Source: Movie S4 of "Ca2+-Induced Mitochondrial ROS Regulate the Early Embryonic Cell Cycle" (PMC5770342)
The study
The authors use frog (Xenopus laevis) oocytes, eggs and early embryos carrying genetically encoded fluorescent sensors. They activate eggs by fertilization, pricking, laser wounding or drugs, and ask how calcium signalling, reactive oxygen species and the early cell cycle are related.

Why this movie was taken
It tests a chemical way of manipulating calcium, without a wound. Two oocytes matured in vitro with progesterone are shown side by side, labelled in some frames. Left: control given ethanol, the solvent (0.1% final). Right: given A23187, a calcium ionophore (a compound that carries calcium across membranes), at 10 µM. From the text, the oocytes express R-GECO, a calcium sensor that gets brighter when calcium rises; the signal is shown in grey. Each large round object is one whole oocyte. The frame interval, the moment of drug addition and the scale are not stated.

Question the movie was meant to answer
Does the calcium signal change in mature oocytes given the ionophore or its solvent alone, and if so, when, where in the oocyte and in what pattern?

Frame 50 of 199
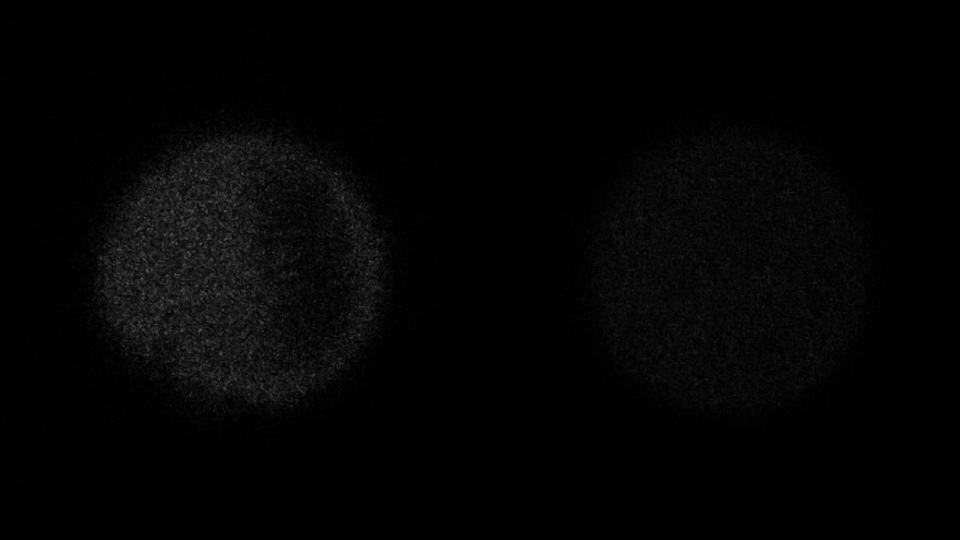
Each oocyte is a single giant cell that progesterone has carried through maturation, a state in which Xenopus oocytes normally wait in metaphase of meiosis II, with Cdk1 activity high and the anaphase-promoting complex held back by Emi2. From other work, cytosolic calcium is kept low while the endoplasmic reticulum holds a large store. Fertilization opens IP3 receptors on that store, and release spreads across the egg as a wave because calcium promotes further release. The rise triggers cortical granule exocytosis and, through CaMKII and calcineurin, exit from meiosis. A23187 should bypass sperm and wound by carrying calcium across membranes, from the medium or from stores; the ethanol control tests whether solvent or handling is enough.

In this frame, R-GECO gives low signal in both cells, with no bright front or focal rise, so the ionophore oocyte shows no sign of a calcium response, whether or not the drug has yet been added. The control is brighter, but this need not mean higher resting calcium, since sensor expression can differ between oocytes. Its darker zone on one side is probably pigment or yolk masking fluorescence, although uneven sensor or calcium cannot be excluded. Each oocyte must therefore be compared with its own baseline.

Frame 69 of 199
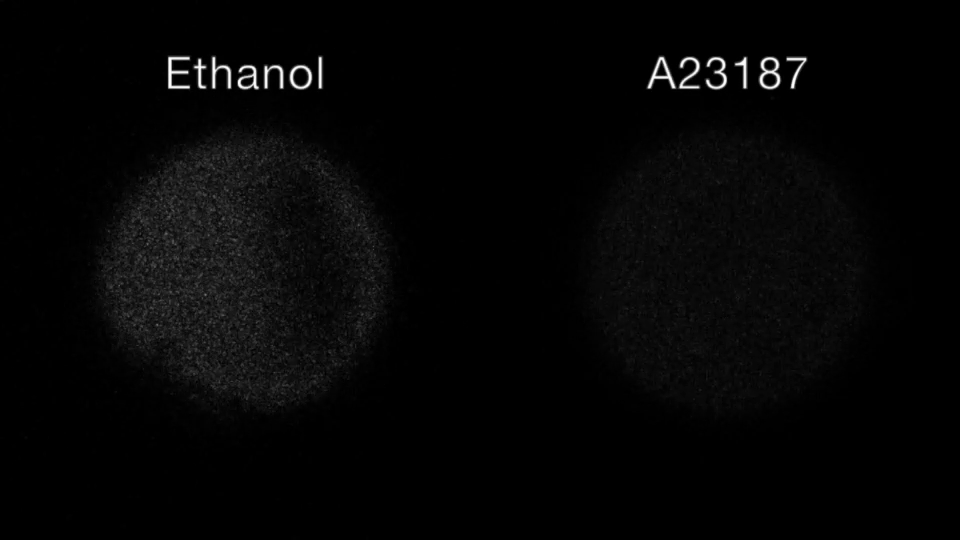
Neither oocyte mounts a calcium response over this interval: R-GECO stays near baseline in both, with no focal rise, advancing front or brightening at the cortex. If the control is slightly dimmer, the change is small and without a pattern, so bleaching or noise would explain it as well as falling calcium. The names that appear identify the treatments but do not show when drug or solvent was added, so this quiet could be pre-treatment baseline or a lag while A23187 enters the membranes and carries in too little calcium to trigger release from the stores.

The control's darker zone keeps its place and shape, which supports a fixed feature such as pigment or yolk, or uneven sensor, over a passing calcium gradient. The steady signal also suggests that neither cell is spontaneously activating, since activation in Xenopus eggs normally brings a large, spreading calcium rise that this sensor should report.

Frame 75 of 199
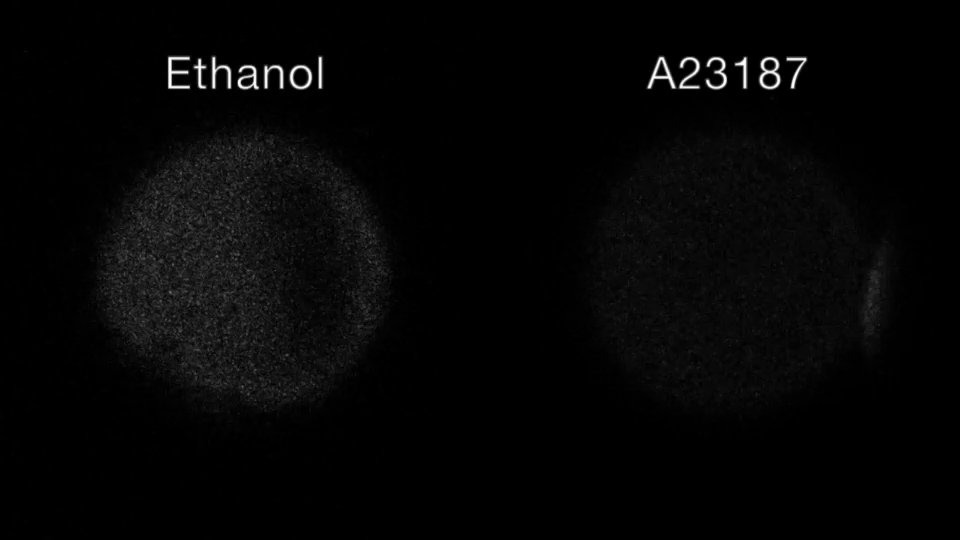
The ionophore oocyte probably begins its calcium response here: R-GECO rises at one margin in a thin sliver along roughly a third of the cell's width, while the rest of the interior and rim stay at baseline. Much of the sliver lies at or beyond the edge of the dim resting fluorescence, as expected if the first calcium rise is at the extreme rim, where the resting cell is almost invisible, or is just coming round from the hidden side. Each image of the oocytes is shown twice in this movie, so the sliver's stillness within a pair says nothing about whether it spreads.

The signal is still weak, only about twice the resting level in the cell, so a pipette or another object at the rim cannot be excluded from this image alone; spread into neighbouring resting cytoplasm would settle it. A start at one place, when the drug should reach the whole surface, would suggest that A23187 brings one patch of cortex to its release threshold first. The control stays quiet, its darker zone unchanged.

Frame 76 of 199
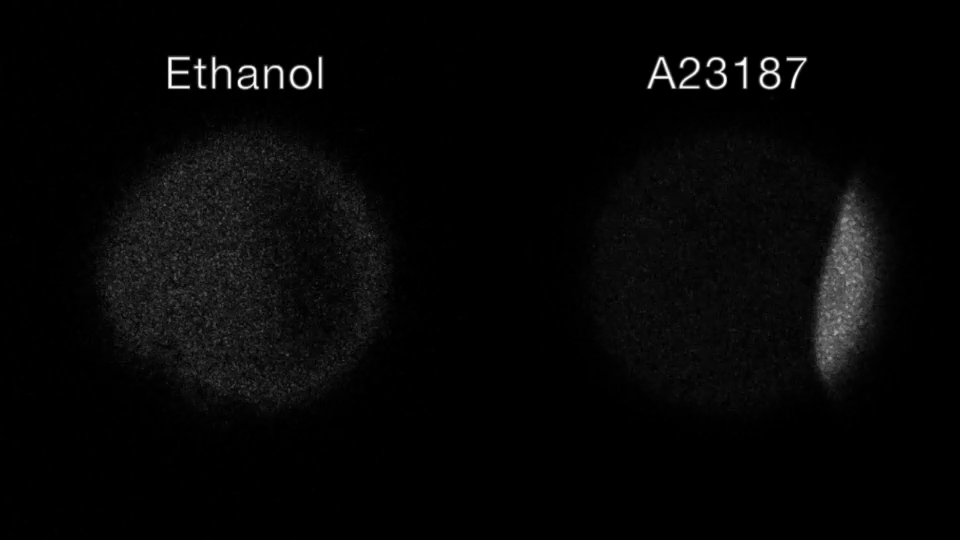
The ionophore oocyte has now launched a calcium rise from one margin. R-GECO is strongly bright, about ten times its resting level, in a lens-shaped zone that has pushed inward by roughly a sixth of the cell's width since the previous frame, from the same edge where the faint sliver lay.

The sharp boundary with still-quiet cytoplasm suggests a self-propagating front, probably calcium-induced release through ER IP3 receptors. Simple ionophore entry should grade away from the membrane and, with drug all around, brighten the whole rim. The one-sided start may mean A23187 reached that cortex first, or that it crossed the release threshold first. A local mechanical disturbance cannot be excluded.

The bright zone also shows that this cell's low baseline was not due to missing sensor. The ethanol control remains quiet, as expected if solvent alone is insufficient.

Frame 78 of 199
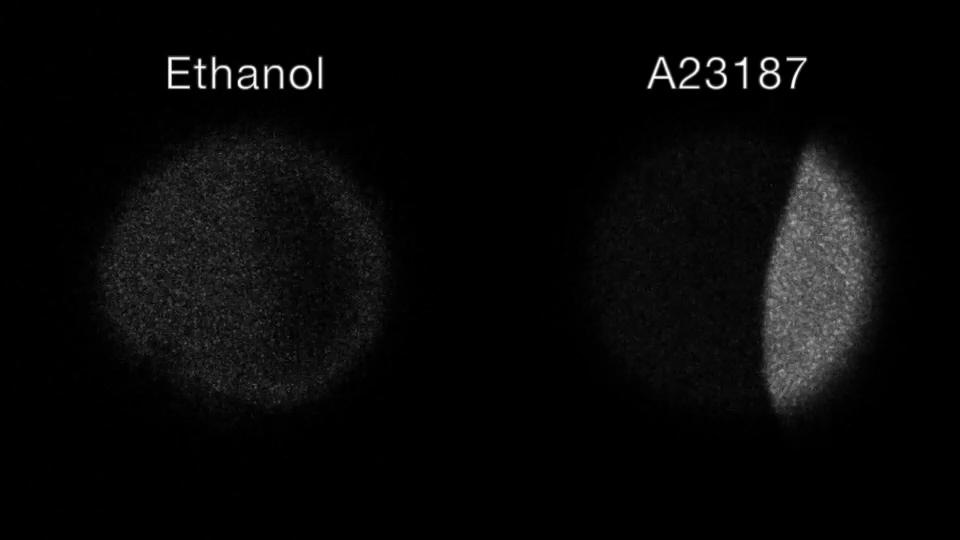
The ionophore oocyte is sustaining a calcium wave that moves into cytoplasm still at rest. R-GECO's bright zone now reaches more than a third of the way across the cell, after another advance of almost a fifth of its width. The front stays sharp and does not lose pace between these two advances, which favours relay: calcium released at the edge probably opens IP3 receptors in the next stretch of ER. Calcium simply diffusing from the margin should slow and blur. A23187 may lower the threshold by loading calcium ahead of the front, although no graded rise shows there. Because yolk limits imaging depth, this may be mainly a wave through the outer cytoplasm.

Behind the front, calcium is still high back to the starting margin, so removal has not yet overtaken release and entry, or the sensor is near saturation. SERCA is the likely remover: during maturation Xenopus oocytes take the plasma membrane calcium pump off the surface (PMC6028574).

The ethanol control remains quiet.

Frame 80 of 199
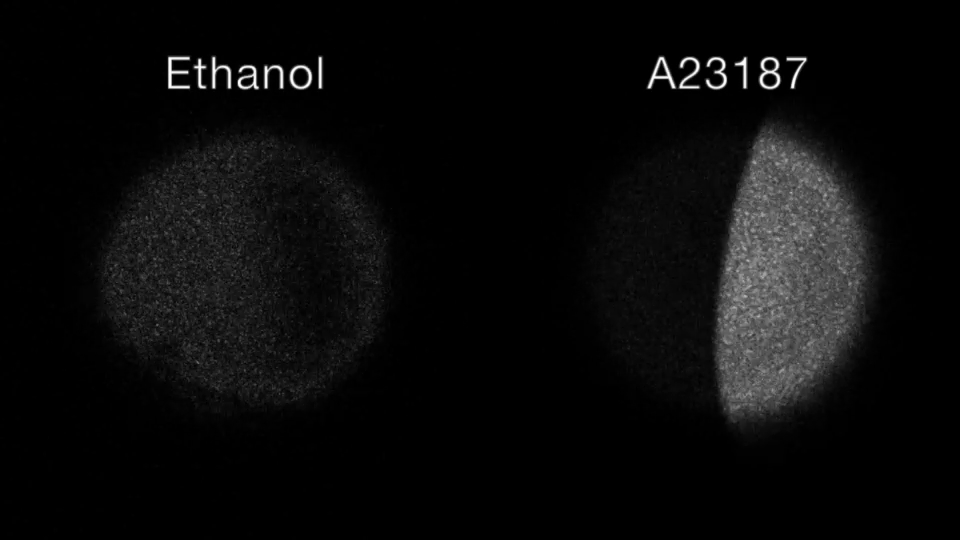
The ionophore oocyte's calcium wave has now crossed the middle of the cell, recruiting roughly another sixth of its width in a single new image. This matches the earlier steps, so the front has not clearly slowed with distance, further favouring relay by ER release over diffusion from the starting margin.

Along its length the front has moved forward nearly equally, one end near the rim gaining slightly on the middle. Its shallow bow toward resting cytoplasm fits a wave spreading from one region of a sphere, although the viewing angle affects that shape. R-GECO still shows no second origin or rim brightening ahead, so A23187 probably acts here mainly as a trigger, with release propagating the signal. Widespread ionophore sensitization below the sensor's detection remains possible.

Cytoplasm near the starting margin has already slipped by roughly a tenth while the newest zone is at its brightest. Calcium there probably peaks as the front passes and then starts to relax, although it remains far above rest. The ethanol control remains quiet.

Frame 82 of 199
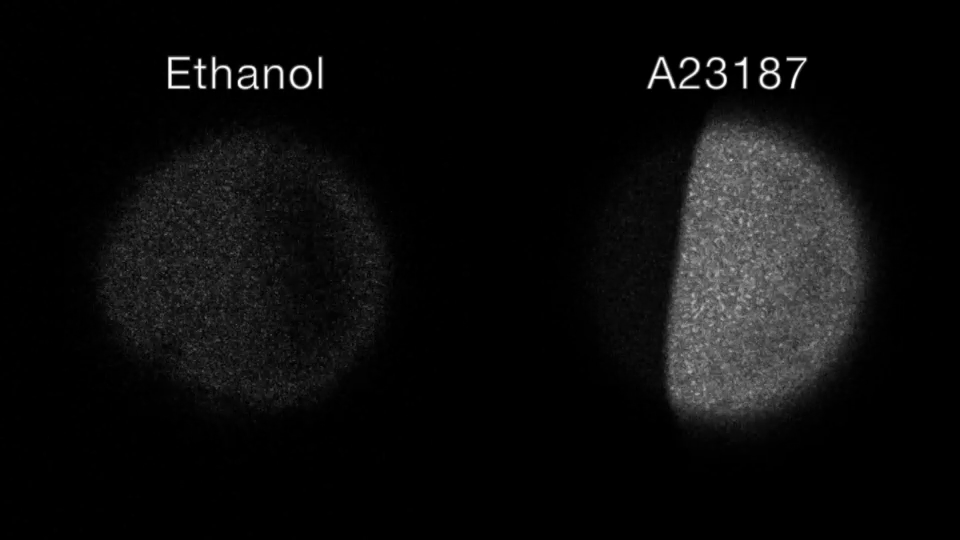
The ionophore oocyte's calcium wave has now spread through about two-thirds of its visible width, without slowing after it passed the middle. The front has also straightened: its two ends at the rim have gained on its centre, halving the earlier bow. A wave expanding equally through a solid sphere from a point on the margin should still bow strongly, so this flatter front better fits calcium release travelling around the outer cytoplasm, although a broad starting region could also produce it. In fertilized Xenopus eggs, the wave is known to run faster in the cortex than in the interior, probably because of how ER and IP3 receptors are arranged.

Behind the front, R-GECO is still high but no longer at its peak: cytoplasm recruited first has lost nearly a fifth of its brightness, and the band crossed in the previous image has lost about a tenth. Early relaxation therefore follows the front in the order of recruitment, probably as release channels begin to close and SERCA recaptures calcium. Cytoplasm ahead stays at baseline, and the ethanol control is still quiet.

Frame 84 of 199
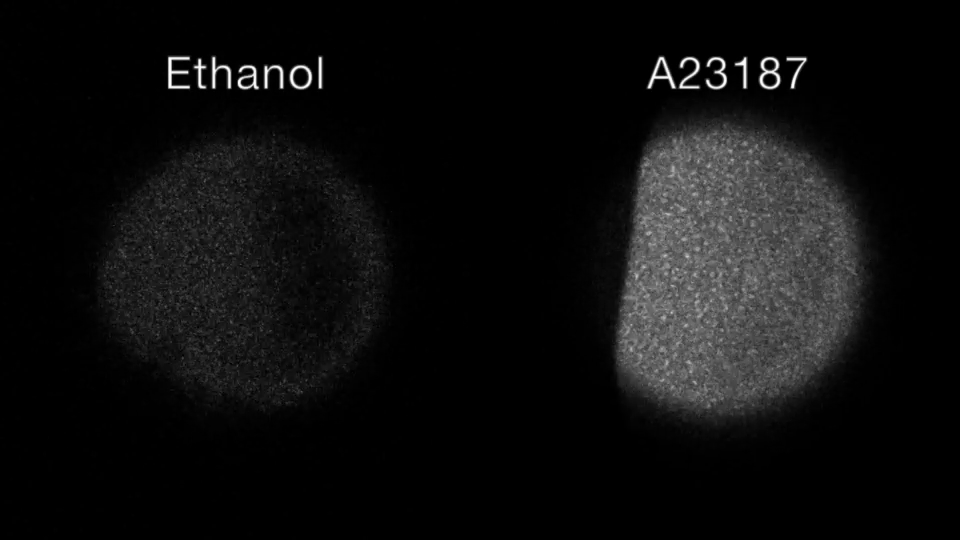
The ionophore oocyte's calcium wave is close to recruiting its whole visible face. The front advances by about another sixth of the cell's width, leaving only a thin crescent at rest opposite the origin. R-GECO stays at baseline there, with no opposing wave or rim brightening. One initiation site therefore still accounts for the whole response, even though A23187 was presumably all around the cell.

The front is now almost straight, consistent with the cortical route suggested earlier. Its even steps are less easy to read: a surface wave of constant speed starting at one margin should look slow near both margins and fast across the middle. Either release speeds up toward the far side, or the view is of a flattened or thin layer. In another movie of this study, a wound-triggered wave also spreads in even steps almost to the rim, so geometry is the likelier reason.

Relaxation continues behind the front: bands crossed earlier are a tenth to a fifth below their own peaks while the newest cytoplasm is at its brightest. The ethanol control remains quiet.

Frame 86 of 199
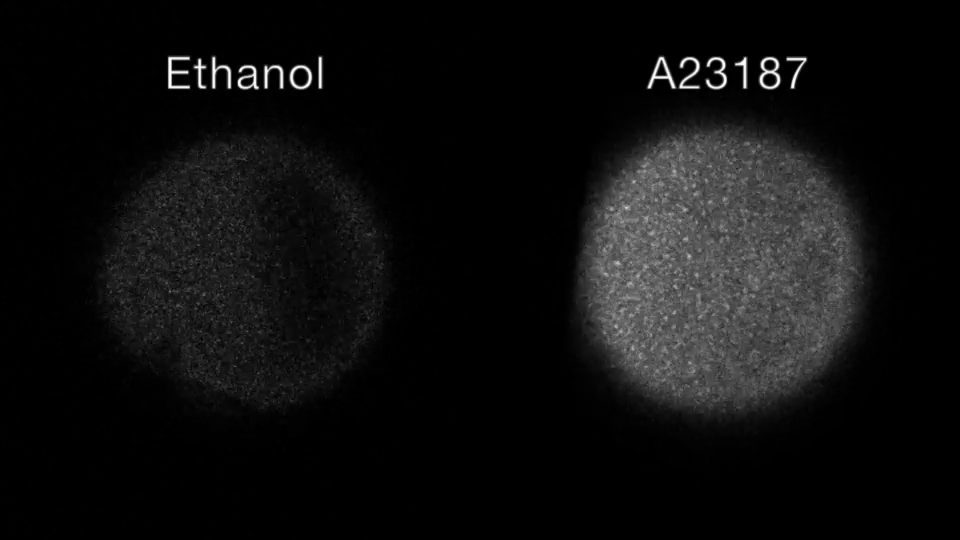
The ionophore oocyte's calcium wave has now crossed essentially the whole visible face. R-GECO is bright throughout the crescent that was still at rest, up to a straight edge at the margin opposite the origin, where the front is probably still cutting across the last of the rim. No part of this face was skipped, so ER stores and release channels appear able to relay the signal throughout it, though the hidden side remains unknown.

The first-recruited cytoplasm is still several times above rest as the last joins, so calcium stays up for longer than the wave takes to cross. The face is therefore elevated all at once, which should let cortical granules and the meiotic exit machinery respond across the cell, although neither is visible here. The newest region is about a third brighter than the starting side. Fixed sensor or pigment differences may add to this, but each earlier band has dimmed from its own peak after the front passed, so early relaxation, probably through channel closure and SERCA uptake, explains most of it.

The ethanol control remains quiet, so solvent alone has not triggered a wave so far.

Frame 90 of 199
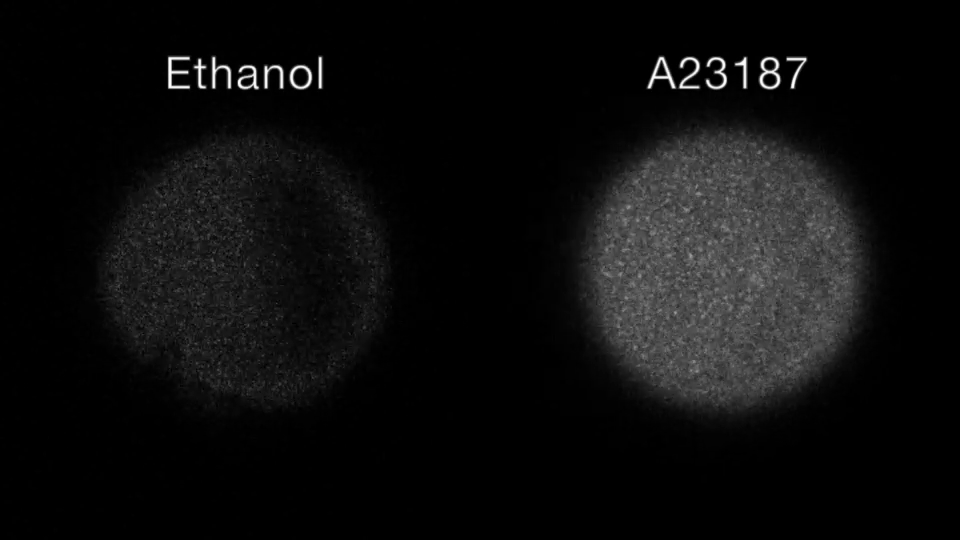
The ionophore oocyte has moved from spreading its calcium wave to holding a cell-wide plateau. The last-recruited side has lost most of its excess brightness, leaving R-GECO nearly even and modestly dimmer across the face. Each region thus peaks as the front passes, falls by about a fifth over a few images, then settles, probably because ER stores discharge, IP3 receptors close and SERCA starts recapturing calcium. Calcium remains far above baseline, so continued release or A23187-carried entry must still nearly match removal, although slow sensor unbinding may add to the persistence.

The far margin has rounded out and now glows faintly all around, which fits a wave running on toward the hidden side, which cannot be seen directly. The cell's outline has also narrowed by about 3%, first at the margin where the wave began. The cortex is probably starting to contract: calcium is known to drive an actomyosin contraction of the cortex in activated Xenopus eggs (PMC11121189).

No second wave arises, and the ethanol control stays quiet and unchanged in size.

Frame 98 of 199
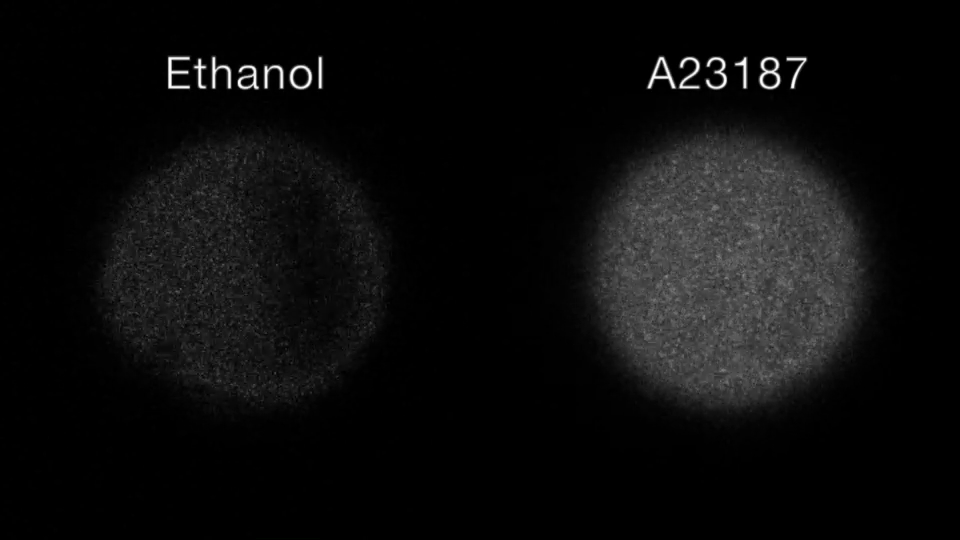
The ionophore oocyte is coming down from its calcium plateau slowly and as a whole. R-GECO loses only about 6% across the face in small steps and stays far above its pre-wave baseline. No trailing edge sweeps across to mirror the advancing front. This later recovery therefore looks like a gradual shift of balance throughout the cytoplasm, probably with SERCA slightly outpacing residual ER release and A23187-carried entry. The plasma membrane pump should contribute little, because oocytes remove it from the surface as they mature (PMC6028574).

The whole face was recruited in about a dozen frames, whereas eight frames have brought only partial decline. This asymmetry fits explosive, self-amplifying release followed by slower pumping, perhaps with the ionophore leaking calcium back from the stores. The control's signal holds steady, so general bleaching is an unlikely cause.

The cell's outline keeps narrowing, now about 6% below its pre-wave diameter, while the control keeps its size. A calcium-driven cortical contraction, perhaps making the cell taller, is the likely reason. No second wave appears, and the ethanol control still shows no response.

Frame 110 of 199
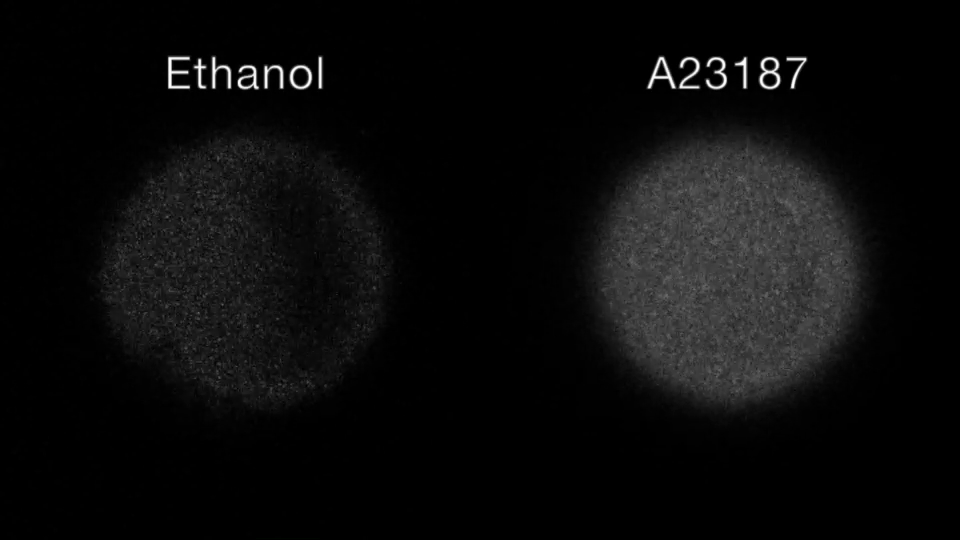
The ionophore oocyte is still lowering its calcium slowly while remaining far above its pre-wave level. R-GECO dims by about an eighth across the whole face, without a second wave or a sudden collapse. Removal, probably mainly by SERCA, therefore still only narrowly exceeds residual release and entry. A23187 could be prolonging the tail by keeping store and plasma membranes leaky, but long calcium elevations also follow fertilization in Xenopus eggs, so the slow decline alone does not prove continuing ionophore action.

A faint darker area shows just inside one margin, about a tenth below the rest. That side was also dimmer before the wave, so weak pigment or yolk masking is more likely than faster local clearance, although the contrast is too weak to decide.

The outline has narrowed to about 8% below its pre-wave diameter, so the probable cortical contraction persists while calcium is high. The ethanol oocyte keeps its size, low signal and fixed darker zone, so solvent alone still evokes no visible response.

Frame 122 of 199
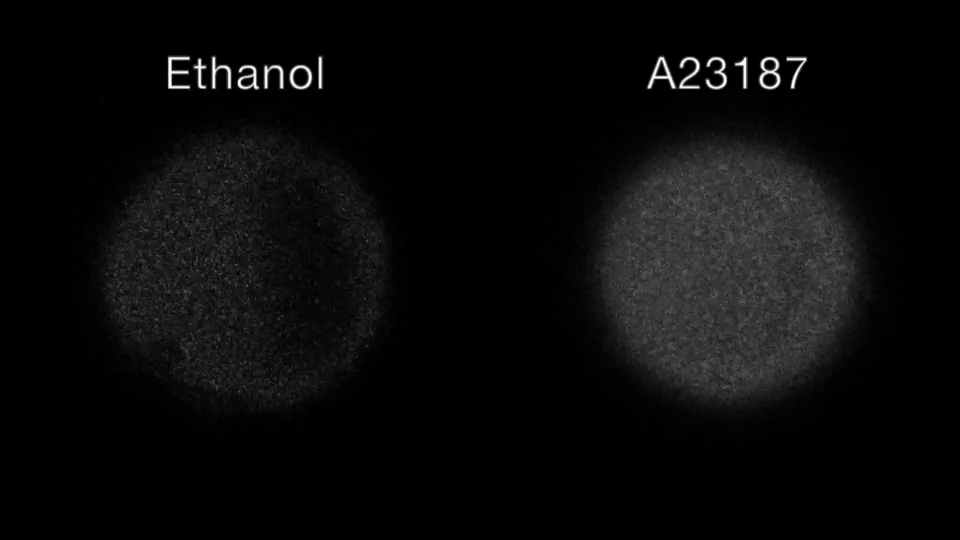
The ionophore oocyte continues its slow, cell-wide return from high calcium. R-GECO loses about another eighth over these twelve frames and stays well above the pre-wave level, with no second wave, local flare or sweeping recovery edge. SERCA uptake therefore probably still only just exceeds entry and store leak. The lack of oscillation fits the single prolonged transient known from fertilized Xenopus eggs, unlike the repeated spikes of mammalian eggs (PMC4227238), although A23187 could also suppress repeats by keeping the stores partly empty.

The faint darker area inside one margin is still about a tenth dimmer, and has not clearly deepened or spread. A region leading the recovery should have grown, so weak pigment or yolk masking remains more likely.

The outline has closed to about 10% below its pre-wave diameter. The narrowing is slower than in the first images after the wave, as expected if the cortex contracts quickly and then holds tension while calcium stays up. The ethanol oocyte remains at its low, patterned baseline and keeps its size.

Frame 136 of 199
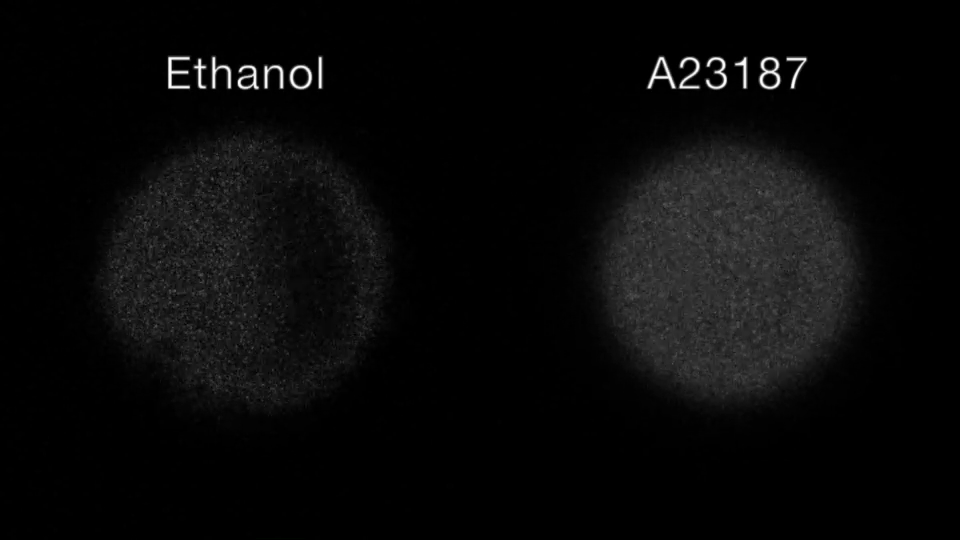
The ionophore oocyte is still easing its calcium down across the whole face, at much the same gentle pace as before. R-GECO loses about 15% of its brightness over these fourteen frames, with no second wave, local flare or abrupt drop, and stays clearly above the pre-wave level. Such a shallow tail suggests that SERCA still only narrowly outruns calcium leaking back, probably helped by A23187 making membranes, including the ER, leaky, and by the scarcity of plasma membrane pumps after maturation. Slow sensor unbinding is a less likely cause of so long a tail, and the control's steady signal argues against general bleaching.

The faint darker area inside one margin can still be made out in the same place, without clear spread. This again favours weak pigment or yolk masking over a region leading the recovery.

The outline has closed a little further, to about 11% below its pre-wave diameter, so the cortex probably remains contracted. The ethanol oocyte stays at its low, patterned baseline, so solvent alone has still produced no response.

